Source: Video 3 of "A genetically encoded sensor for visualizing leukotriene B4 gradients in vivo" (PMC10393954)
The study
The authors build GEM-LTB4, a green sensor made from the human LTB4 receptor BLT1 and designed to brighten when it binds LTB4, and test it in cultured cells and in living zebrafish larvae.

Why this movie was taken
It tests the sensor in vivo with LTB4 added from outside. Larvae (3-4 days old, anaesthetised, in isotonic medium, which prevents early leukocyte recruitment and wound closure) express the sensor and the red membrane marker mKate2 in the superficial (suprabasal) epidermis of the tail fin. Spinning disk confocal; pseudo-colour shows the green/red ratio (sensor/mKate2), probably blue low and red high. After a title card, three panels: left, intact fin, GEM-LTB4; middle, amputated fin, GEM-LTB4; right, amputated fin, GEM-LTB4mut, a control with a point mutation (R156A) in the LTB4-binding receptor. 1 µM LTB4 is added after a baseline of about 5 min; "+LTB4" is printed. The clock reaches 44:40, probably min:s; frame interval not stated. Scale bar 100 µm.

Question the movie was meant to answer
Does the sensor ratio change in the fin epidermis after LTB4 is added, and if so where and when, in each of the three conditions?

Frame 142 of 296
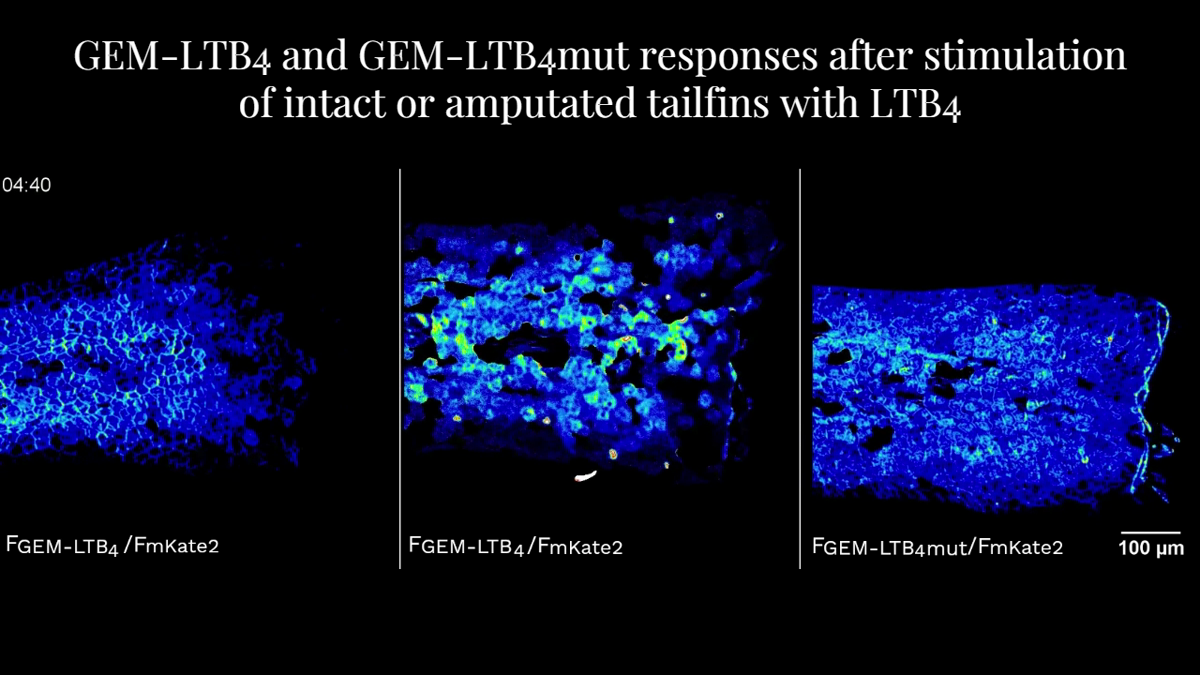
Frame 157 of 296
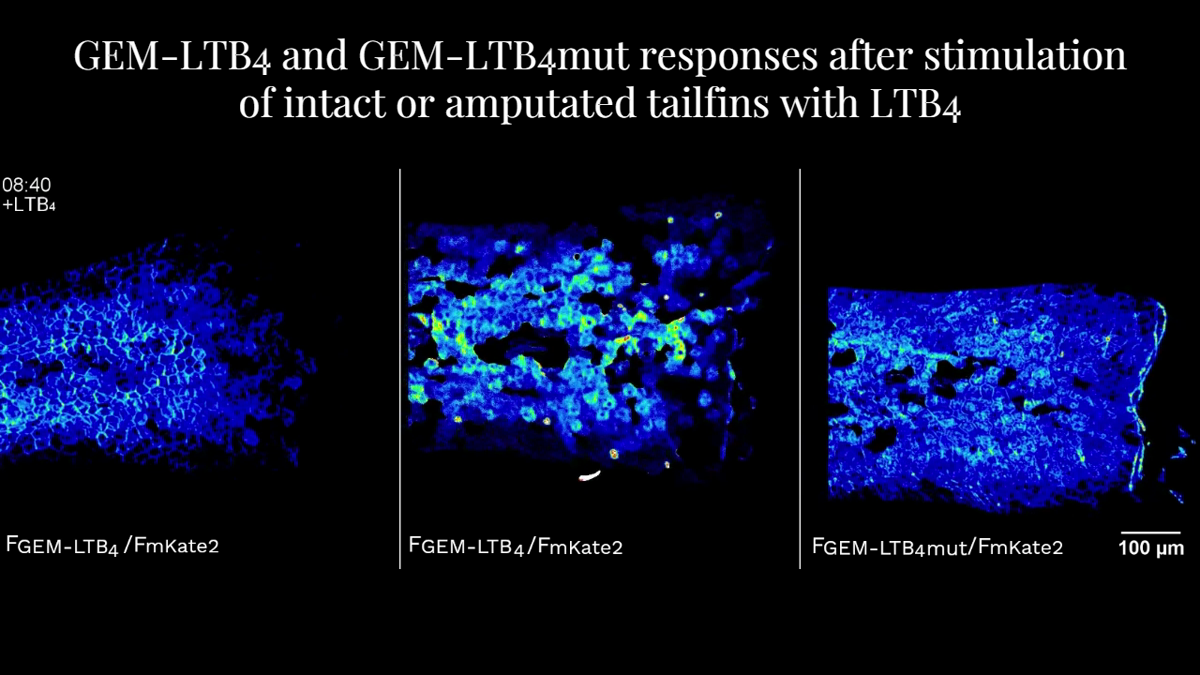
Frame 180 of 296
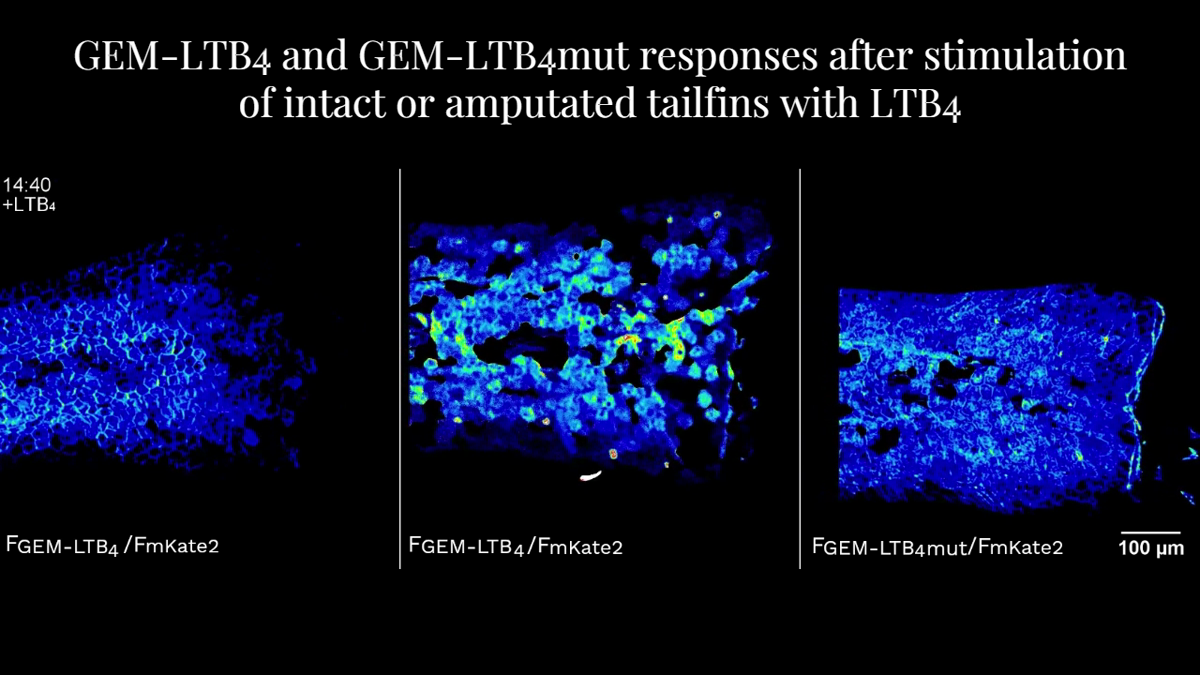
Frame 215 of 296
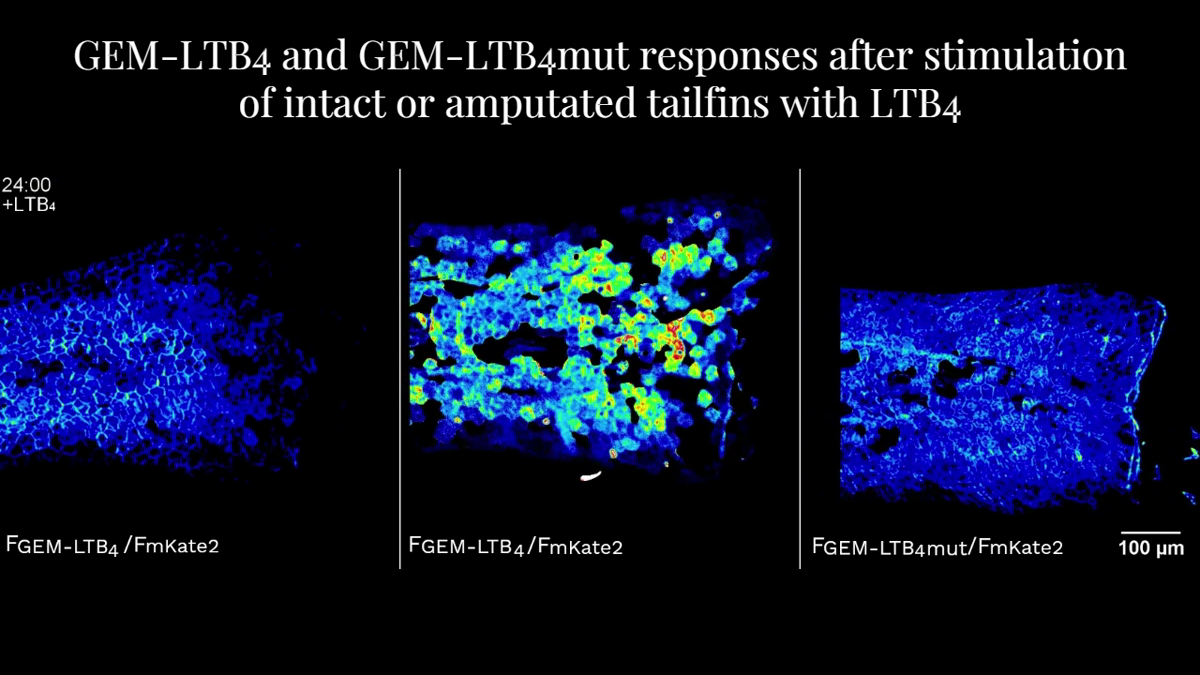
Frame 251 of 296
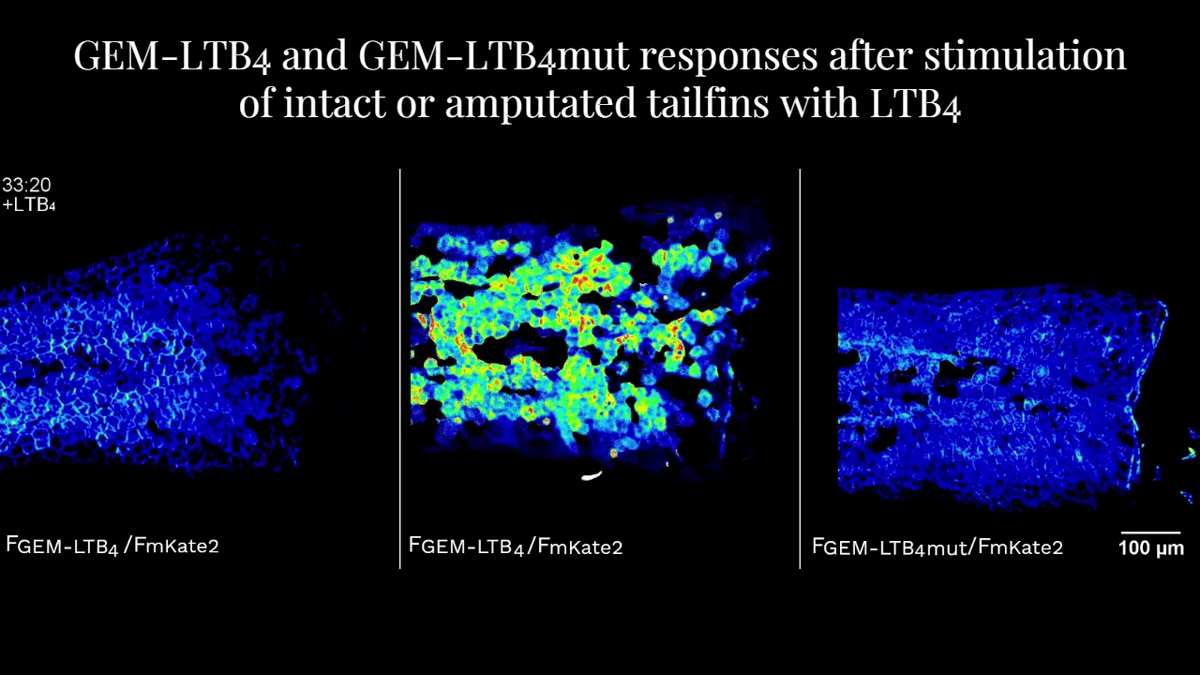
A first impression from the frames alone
The response spreads in two stages: slowly over the first 200 µm, then almost at once over the next 250 µm, with the margins before the midline. Seen: cells beside the cut rise first (half-way at about 15 min), tissue at 200 µm at about 22 min, and tissue from 250 to 500 µm nearly together at about 24-27 min, with far margin cells ahead of the midline. Known: diffusion from a single edge should slow with distance, and the sensor responds within about a minute in cultured cells. Inference: a second process may take over deep in the fin, such as fluid flow through the fin-fold space, a second entry route (for example general leakage of the sheet after prolonged exposure), or LTB4 made by the tissue in response to LTB4.

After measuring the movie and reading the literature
Attractant reaches distant fin edges nearly all together
In one amputated zebrafish fin, the response to added LTB4 moved inward from the cut for about 240 µm, but beyond that the fin edges lit up nearly together and ahead of the midline, which may mean that LTB4 also entered somewhere other than the cut.

No test of cause is possible with this material: there is no inert dye, no second larva imaged past 210 µm and no block of LTB4 synthesis with added LTB4. What follows is an arrival pattern in one fish and its most likely reading.

The movie asks how LTB4 added to the bath enters a larval zebrafish fin. The first reader saw the response advance from the cut, then appear almost at once in distant tissue, edges first. I reduced the clip to 68 real images, inverted the colours and timed the half-rise in cell-sized tiles.

Within 240 µm of the cut, time follows distance closely (correlation 0.82 in 48 margin tiles, 0.83 in 52 midline tiles). In the far margins it nearly stops doing so: 84 of 115 tiles lie within 2 minutes of 23.7 minutes, with a weak remaining trend (0.23). The midline does not share this; its 96 tiles keep getting later (0.69). At matched distance, 99 of 115 far margin tiles precede the midline median. So the second stage is seen in the margins, and the midline merely lags. Colour scale, bleaching and baseline do not account for it, although absolute thresholds were too noisy to confirm it.

The direction of arrival turns. Near the cut the front runs along the fin; far away it runs from edge to midline, at a similar pace. Cut-only diffusion fits the margins poorly even with a transient bath pulse (chi2 54.9), and adding slow uniform entry fits well (9.7). Intact edges also rise faintly from about 18-20 minutes, and intact larvae mobilise leukocytes when LTB4 is added (Supplementary Fig. 6a).

Several results count against simple surface entry. Intact edges gain about a tenth of the far-margin response. The paper's other example larva is confined to the cut region at 30 minutes (Fig. 3b). The midline alone does not demand leak: a closed end fits it too. Fitted sensitivities disagree with the measured EC50. Uniform flow did not help, but a fast fin-fold path or an unseen tear remains possible. A relay of tissue-made LTB4 is less likely, because the rise broadens with distance.

The paper, the nearest work opened, plots only 210 µm, averaged by distance from the wound (Fig. 3d). What is left as new is the margin plateau beyond that range and the edge-first order, in one larva. The practical point is modest: such profiles should not be turned into diffusion constants on the assumption that all LTB4 enters through the wound.

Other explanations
Fast path or flow in the fin-fold space along the margins, then inward diffusion (about 20%). For: margins nearly simultaneous, midline late. Against: uniform flow from the cut adds nothing to the 1D fit (chi2 55.4 versus 54.9); a path starting only past 240 µm was not modelled. Dye would decide.
Damage or a tear elsewhere in this animal (about 10%): would explain why intact and Fig. 3b larvae differ; no tear was identified.
Diffusion from the cut with a closed end or anatomical differences (about 8%): fits midline, not margins (38.5); 2D geometry not modelled.
Tissue-made LTB4 or relay (about 5%): the rise broadens with distance and fades from the cut inward, unlike a relay; not excluded.
Delivery by blood (about 3%): midline is last.
Artefact (about 4%): colour scale, bleaching and baseline tested; T50 is normalised to each tile's own peak, and absolute thresholds were too noisy to replace it. Sensor kinetics (0.77 s, no internalisation) are too fast to matter.

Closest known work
PMC10393954 (source, opened): nearest. Same: wound gradient to about 200 µm, limited intact entry. Left as new: the margin plateau past 240 µm and edge-before-midline order, in one larva. PMC11661168 (passages opened): isotonic amputated larval fins stay permeable; concerns ions and vessel leakage, not inward LTB4. PMC7721437 (passages opened): fish skin ion permeability and currents between epidermal cells; no lipid entry map. PMC7372224 (abstract only): LTB4 signalling in neutrophil swarms.

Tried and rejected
Repeated video frames collapsed to 68 images. Colour-scale distortion, baseline covariate and bleaching correction left the T50 pattern. Absolute thresholds rejected in dim margins because pre-rise drift triggers them. The mutant panel drifts early and registers poorly, so it is a weak bleaching reference. A small reversal at the body-side border is not relied on; the crop edge moves about 6 px. Uniform flow and a bath pulse did not rescue cut-only entry in the margins. Searches in checks gave nothing closer.

